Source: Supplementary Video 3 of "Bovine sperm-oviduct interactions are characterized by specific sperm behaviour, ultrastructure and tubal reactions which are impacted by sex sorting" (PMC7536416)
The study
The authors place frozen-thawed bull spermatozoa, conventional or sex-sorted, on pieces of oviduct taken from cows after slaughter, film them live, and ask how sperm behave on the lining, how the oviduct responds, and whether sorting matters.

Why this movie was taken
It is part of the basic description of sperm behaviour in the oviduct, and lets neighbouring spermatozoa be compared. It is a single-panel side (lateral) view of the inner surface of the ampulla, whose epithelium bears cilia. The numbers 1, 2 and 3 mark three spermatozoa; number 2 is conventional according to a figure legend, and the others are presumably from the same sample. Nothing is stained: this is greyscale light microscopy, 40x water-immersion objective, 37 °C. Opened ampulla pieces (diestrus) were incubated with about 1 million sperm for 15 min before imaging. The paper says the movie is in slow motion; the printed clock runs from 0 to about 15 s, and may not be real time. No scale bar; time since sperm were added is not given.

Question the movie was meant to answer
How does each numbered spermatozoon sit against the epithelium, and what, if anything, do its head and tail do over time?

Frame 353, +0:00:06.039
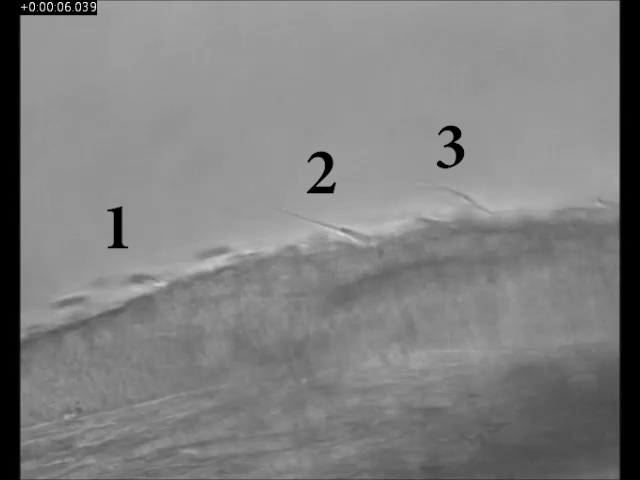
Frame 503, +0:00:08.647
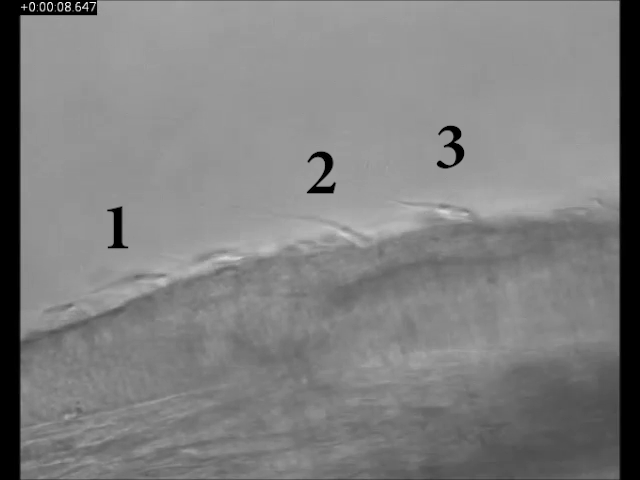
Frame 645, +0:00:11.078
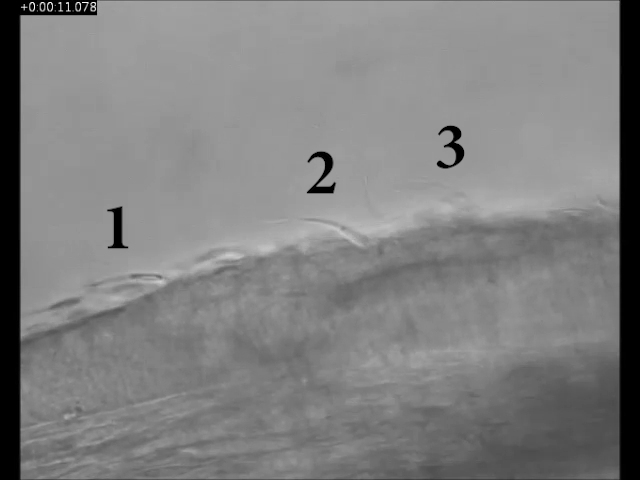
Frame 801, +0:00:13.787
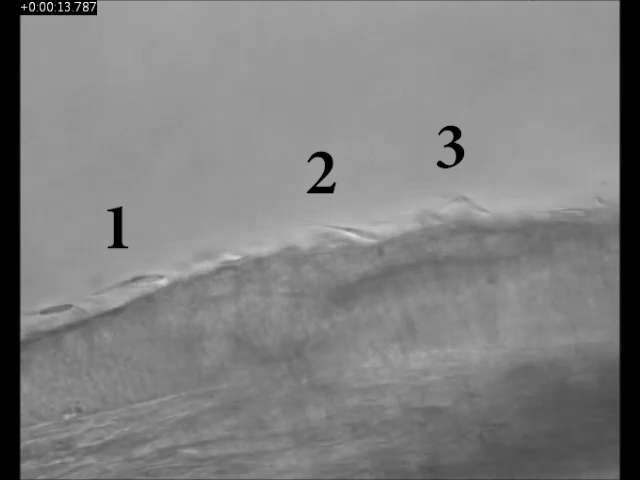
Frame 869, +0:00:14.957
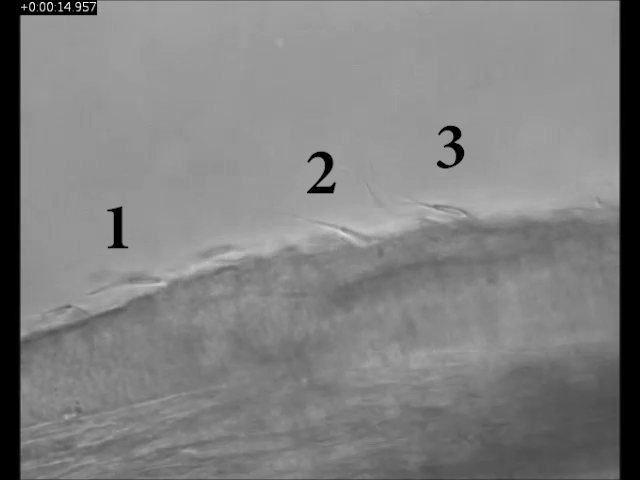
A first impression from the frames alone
The regular rhythm lengthens step by step after about 9 s. Seen in the kymograph: after eleven fairly even onsets, the following intervals grow to roughly 73, 90 and 106 frames (about 1.3, 1.6 and 1.8 clock seconds), while the sawtooth keeps its shape and roughly its height. Inference: if the rhythm is aliased, a very small drift in the true beat rate, well under 1 Hz, would produce this, making the aliased signal a sensitive readout of ciliary or flagellar frequency. If it is a real slow cycle, it has about halved in rate without losing amplitude. Fatigue, cooling, altered load or camera timing drift are all possible. Large blurred bodies cross the lumen at about the same time, but nothing links them causally.

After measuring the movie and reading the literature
Apparent slowing is a stroboscopic illusion
A small beating structure on the cow oviduct lining seems to slow to half its pace, but the movie's own clock indicates that it beats about 29 times a second and speeds up by about 2%, which the video's frame sampling turns into a false slowing rhythm.

First, what the evidence cannot decide. The timestamps cannot separate a beat of 29 Hz from one of 71 Hz: in 70 of 70 synthetic epochs a 71 Hz beat was read as 29 Hz. That the true beat rises rather than falls therefore rests on 71 Hz being implausible for a cilium or sperm tail. The cause was not tested, and the lengthening sawtooth was not searched for directly in other movies.

Between spermatozoa 1 and 2 an arched dark body rises and falls above the ciliary fringe. Its kymograph is a sawtooth with teeth every 0.7-1.0 s for ten intervals, then 1.50, 1.44 and 2.07 s, at unchanged height. The observation is right.

The slow rhythm is not the motion of the structure. The burned-in clock shows images on a 10 ms camera grid but spaced 30, 40, 30 ms, with one longer step each second. This unevenness separates most aliases. In 7 of 7 epochs the body's brightness is best explained by 28.7-29.5 Hz (R2 0.73-0.81), not by the visible cycle (0.47-0.61). At the same timestamps a synthetic slow sawtooth is recognised in 69 of 70 epochs and a synthetic 29 Hz beat in 70 of 70. The beat went from 28.73 to 29.28 to 29.45 Hz. Seen at about 30 images per second, a rise toward 30 lengthens the stroboscopic cycle, and the tooth intervals give back the same values: 28.6-29.0, then 29.3, 29.3 and 29.5 Hz. So the reader's guess of aliasing is supported; a halved rate and timing drift are not.

Is the rise peculiar to this body? Only partly. Its lasting shift (+2.2%) exceeds that of 9 of 10 other tracked sites (-1.4 to +1.2%), and the tenth is doubtful. Yet 5 of 10 other sites also rose between 8 and 9.5 s while 4 fell, and 4 of 10 wandered over a larger total range. A small shared influence is possible; a pure clock error is not, because the percentages differ in size and sign. Sites in Movies 6 and 7 wander by 0.15-2 Hz.

Slow correlated wander is established for Chlamydomonas flagella (PMC7616081). The source paper's passages and Figs 1, 2 and 4 do not show this effect. The fringe here beats above the paper's 8-21 Hz, but bovine values of 23±5 Hz are in print (PMC4832340). I infer a ciliary tuft; a sperm part is not excluded. Slow cycles in this published movie should not be read as biology without its clock.

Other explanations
1) True cycle near 1 Hz that halves its rate: about 3%. Against: worse fit in 7 of 7 epochs; the same test recognises such a cycle in 69 of 70 synthetic epochs.
2) Camera or clock drift: about 1%. Against: same timestamp pattern before and after frame 516; a time-base error would move all sites by the same percentage, but 10 other sites moved by -1.4 to +2.5%.
3) Field-wide warming or another shared influence: about 10% as a contributor. For: 5 of 10 other sites also rose at 8-9.5 s. Against: 4 of 10 fell, and late-minus-early shifts have mixed sign (4 up, 6 down or nil).
4) Fatigue, cooling or load slowing the beat: about 2%. Needs the 71 Hz mirror, which sampling cannot exclude.
5) Large blurred bodies crossing the lumen as cause: about 3%, untested, one coincidence.
6) Codec artefact: below 1%. Refresh jumps recur every 116 file frames throughout and do not match the intervals.

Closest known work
PMC7616081 (opened, passages), the nearest for the biology: Chlamydomonas flagella show slow, correlated wander of interbeat interval over seconds (example 6.0 s; about 250-1000 beats). Same: slow frequency wander with beating maintained. Differs: alga, high-speed tracking.
PMC4538602 (opened, passages), the nearest for the artefact: mouse oviduct CBF with the rate chosen by the Nyquist theorem. Differs: no beat-note or drift.
PMC4832340 (opened, passages): bovine ampulla CBF 17.5±4.8 to 23.1±5.1 Hz at 100 fps.
PMC6659645 (opened, passages): same camera and software at 100 fps, no drift within a clip in the passages read.
PMC3973360 (search result only): flagellar frequency variability and slips.
Left as new: nothing in kind; only the particular case of one bovine oviduct structure drifting by about 2%.

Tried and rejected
First clock reading confused 6 with 8 and made epochs prefer different aliases (11, 21, 41 Hz); corrected. Half-frequency fundamental (14.4 Hz): no power. Uniform frequency shift of all sites: rejected. My earlier statement that the shift is simply local and no larger than the neighbours' was too wide; a check shows a partly shared rise at 8-9.5 s and an unusually lasting shift in this body. Three-harmonic fits before the clock correction sometimes preferred other frequencies (23.7, 35.6, 13.8 Hz); after correction 28.7-29.5 Hz is best in 7 of 7 epochs with 1, 2 or 3 harmonics. False 30 Hz peaks in other movies came from slow intensity trends and were removed. A fixed 40 Hz line at the edge of Movie 8 was not taken as biology.

